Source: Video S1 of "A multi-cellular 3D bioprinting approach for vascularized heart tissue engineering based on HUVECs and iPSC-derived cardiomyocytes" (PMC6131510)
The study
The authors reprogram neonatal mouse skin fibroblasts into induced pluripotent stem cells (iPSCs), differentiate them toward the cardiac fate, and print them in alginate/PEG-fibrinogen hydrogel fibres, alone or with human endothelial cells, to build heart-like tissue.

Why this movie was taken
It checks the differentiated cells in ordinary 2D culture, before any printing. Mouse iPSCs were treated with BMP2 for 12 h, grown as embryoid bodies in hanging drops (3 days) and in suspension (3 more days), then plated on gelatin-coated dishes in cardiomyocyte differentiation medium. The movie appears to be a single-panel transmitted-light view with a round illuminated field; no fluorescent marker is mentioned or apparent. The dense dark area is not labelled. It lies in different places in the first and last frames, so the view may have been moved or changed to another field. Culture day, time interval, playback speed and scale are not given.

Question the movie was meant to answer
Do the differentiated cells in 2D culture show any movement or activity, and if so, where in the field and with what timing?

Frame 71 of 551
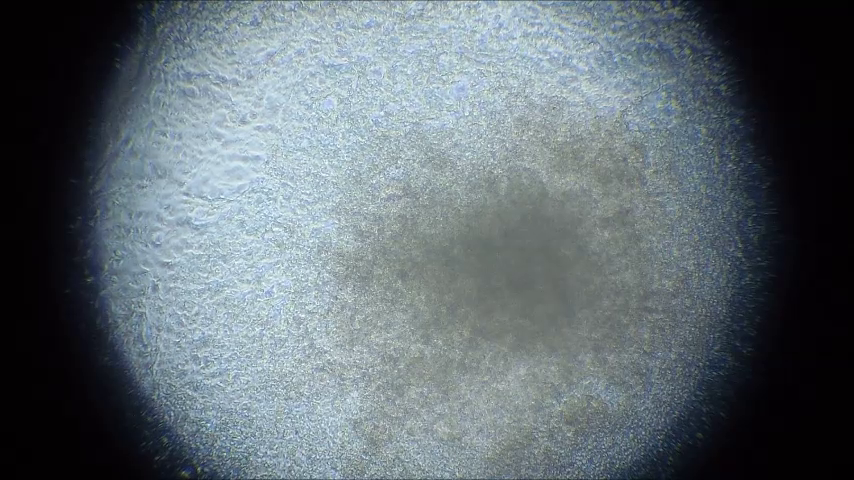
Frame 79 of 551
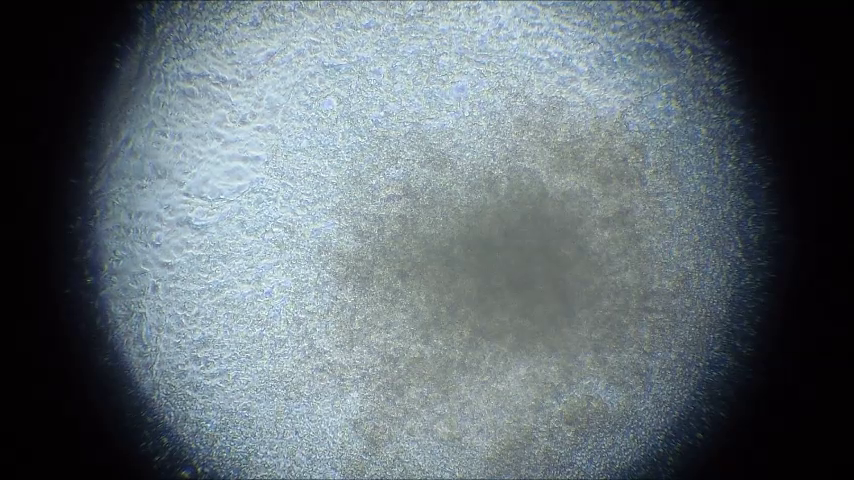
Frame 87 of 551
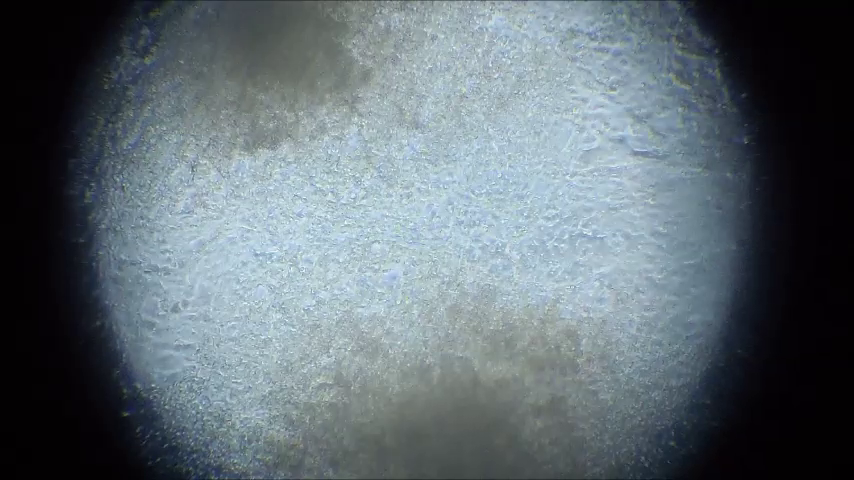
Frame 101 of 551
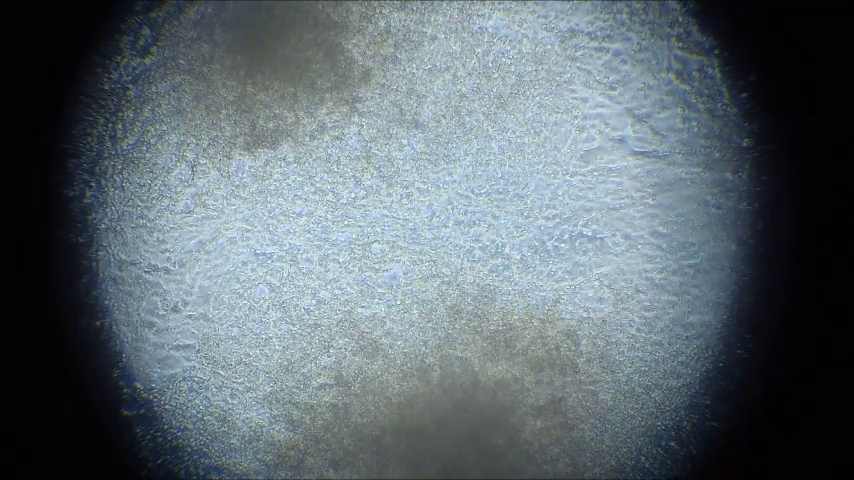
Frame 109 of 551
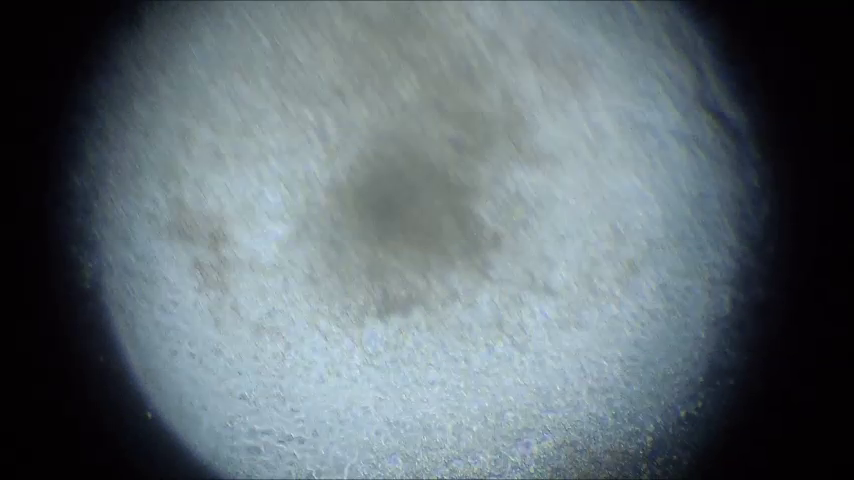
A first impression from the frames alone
A contraction wave passes from one embryoid-body outgrowth into another. Seen (notes): the first core's side is already drawn in, then mid-bridge, then the second core's rim moves over about 6 frames. The frames show a continuous granular sheet without an obvious gap. Established knowledge: gap-junction coupling can carry such a wave. Inference: separately plated bodies may have fused functionally, which matters for assembling printed tissue from separate units. Only one crossing is seen, at the end of a dish move, and the masses could be lobes of one body.

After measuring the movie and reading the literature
Heartbeat wave runs past two dense cell masses
In a dish of stem-cell-derived mouse heart cells, contraction moves in one direction past one dense clump, across the tissue between, and on to a second clump; the whole passage is seen once and its two halves repeat, but the movie cannot show that the clumps began as separate bodies or that the first one starts the beat.

When embryoid bodies are plated they flatten and spread, and patches of new heart muscle begin to beat. Video S1 was offered as evidence of that beating. The question is whether a beat travels from one dense mass, through the sheet between, to another.

What cannot be tested comes first. Nothing in this culture identifies the bodies, records electrical activity or blocks coupling. And one test went against the reading: the lower core is not shown to be the source. Shortening begins in thin outgrowth at the field's lower-left edge and passes beside that core, whose centre shows no beat-locked motion, though thick tissue may hide it.

The movement itself is real. In frames 87-98 the view is still, and local shortening moves from beside the lower core to mid-bridge at 87.9, the upper core's left rim at 91.3 and its right rim at 92.9. This is the only view with the whole path, so the full passage is 1 of 1 beat, and its beginning was already under way. The halves repeat: first core's side to bridge in 3 of 3 earlier beats, bridge to upper core in 2 of 2, one of them on few bridge points. The beat came within 0.3 frame of the time predicted from the earlier beats. All 15 fitted beat windows run the same general way. One-to-one conduction over the whole path is stitched together from views.

The compressed video is still sharpening after a pan, and after another pan my measure gave false compression. I therefore compared whole displacement patterns. Those of frames 87-94 match phase-matched frames in two other views with correlations of 0.76-0.97, but not quiet phases. An artefact of this pan would not do that. A passive bridge is unlikely, since it compresses in its turn, but without calcium imaging it is not excluded.

The masses may be lobes of one body: Fig. S1 and Fig. S4 show single outgrowths with several dark patches, though Fig. S4 also shows bodies close enough to merge. Gap junctions are untested here; Cx43 is shown only in 3D gels.

The paper, as far as I read it, says only that large areas contract. Stem-cell-derived cardiomyocyte sheets and fused cardiac spheroids are already known to conduct. What is left is the setting: one undesigned bridge in one dish. Labelled bodies, calcium imaging and a cut across the bridge would settle it.

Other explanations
1) Dish movement or codec refinement after the pan, about 2%. For: sharpness rise, and false compression after another pan. Against: phase-matched displacement fields in two other views agree at 0.76-0.97 and quiet phases do not; onset predicted to 0.3 frame.
2) Passive pulling of a non-contracting bridge, about 8%. For: no calcium data, and small blurred strain can include tethering. Against: the bridge compresses locally in its own turn.
3) Two lobes of one plated body, about 50% (a rival to the meaning, not to the wave). For: Fig. S1 (CMs) and Fig. S4 (day 9-10) show one outgrowth with several dark patches. Against: masses about 420 px apart in a field about 650 px wide; Fig. S4 day 7 also shows separate and touching bodies. Plating was roughly 4 EB/cm2.
4) A third source off field that drives the tissue at both masses: compatible with the data and favoured over the first core as source. It does not remove the passage through the bridge.
5) Independent pacemakers with a fixed lag, about 3%. Against: graded onset across the bridge and lag of 4.9-5.0 frames from bridge to right rim in both beats that show it.

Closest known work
NEAREST OPENED: PMC7511828 (opened, passages): motion-vector and field-potential mapping of hiPSC-cardiomyocyte sheets; spontaneous excitation runs one way across the sheet. Same: label-free contraction waves in a stem-cell-derived sheet. Differs: uniform human sheet, no dense bodies; it also reports that spontaneous contraction starts at multiple sites, so contraction order need not be electrical order.
PMC5929561 (opened, passages): fused cardiac spheroids in a row; action potentials cross five within 20 ms, and cross a fibroblast spheroid with delay. Same: excitation passes between fused units. Differs: deliberate fusion, 3D, voltage dye, paced.
PMC3123623 (opened, passages): single mouse cardiomyocytes synchronise through a fibroblast bridge. Differs: single cells on a chip.
PMC4710702 (opened, passages): calcium synchrony in iPS-cardiomyocyte clusters from EBs; no crossing between bodies in the passages read.
PMC8178324, PMC8313529, PMC10487143: abstract openings only.
LEFT AS NEW: only the setting, an undesigned bridge between two masses in a plated mouse iPSC outgrowth, with the first core apparently bypassed. Searches covered the open part of PubMed Central only.

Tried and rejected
The first displacement script returned nothing and was replaced. Raw per-frame difference in frames 87-100 was not informative, because the codec refines the whole image at once. Displacement magnitude was replaced by local compression to reduce tethering. The first core as source was looked for and not found. Frames 240-253 were tried as a no-beat codec control and could not serve: residual shift gave false compression. Phase-matching of displacement fields was used instead. Late frames drift and beats after about 412 were not fitted. Whole-frame signals of Videos S2 and S3 gave no test of the bridge. My first version claimed that every beat crosses one-to-one; the per-view count does not support that wording, and it was narrowed.

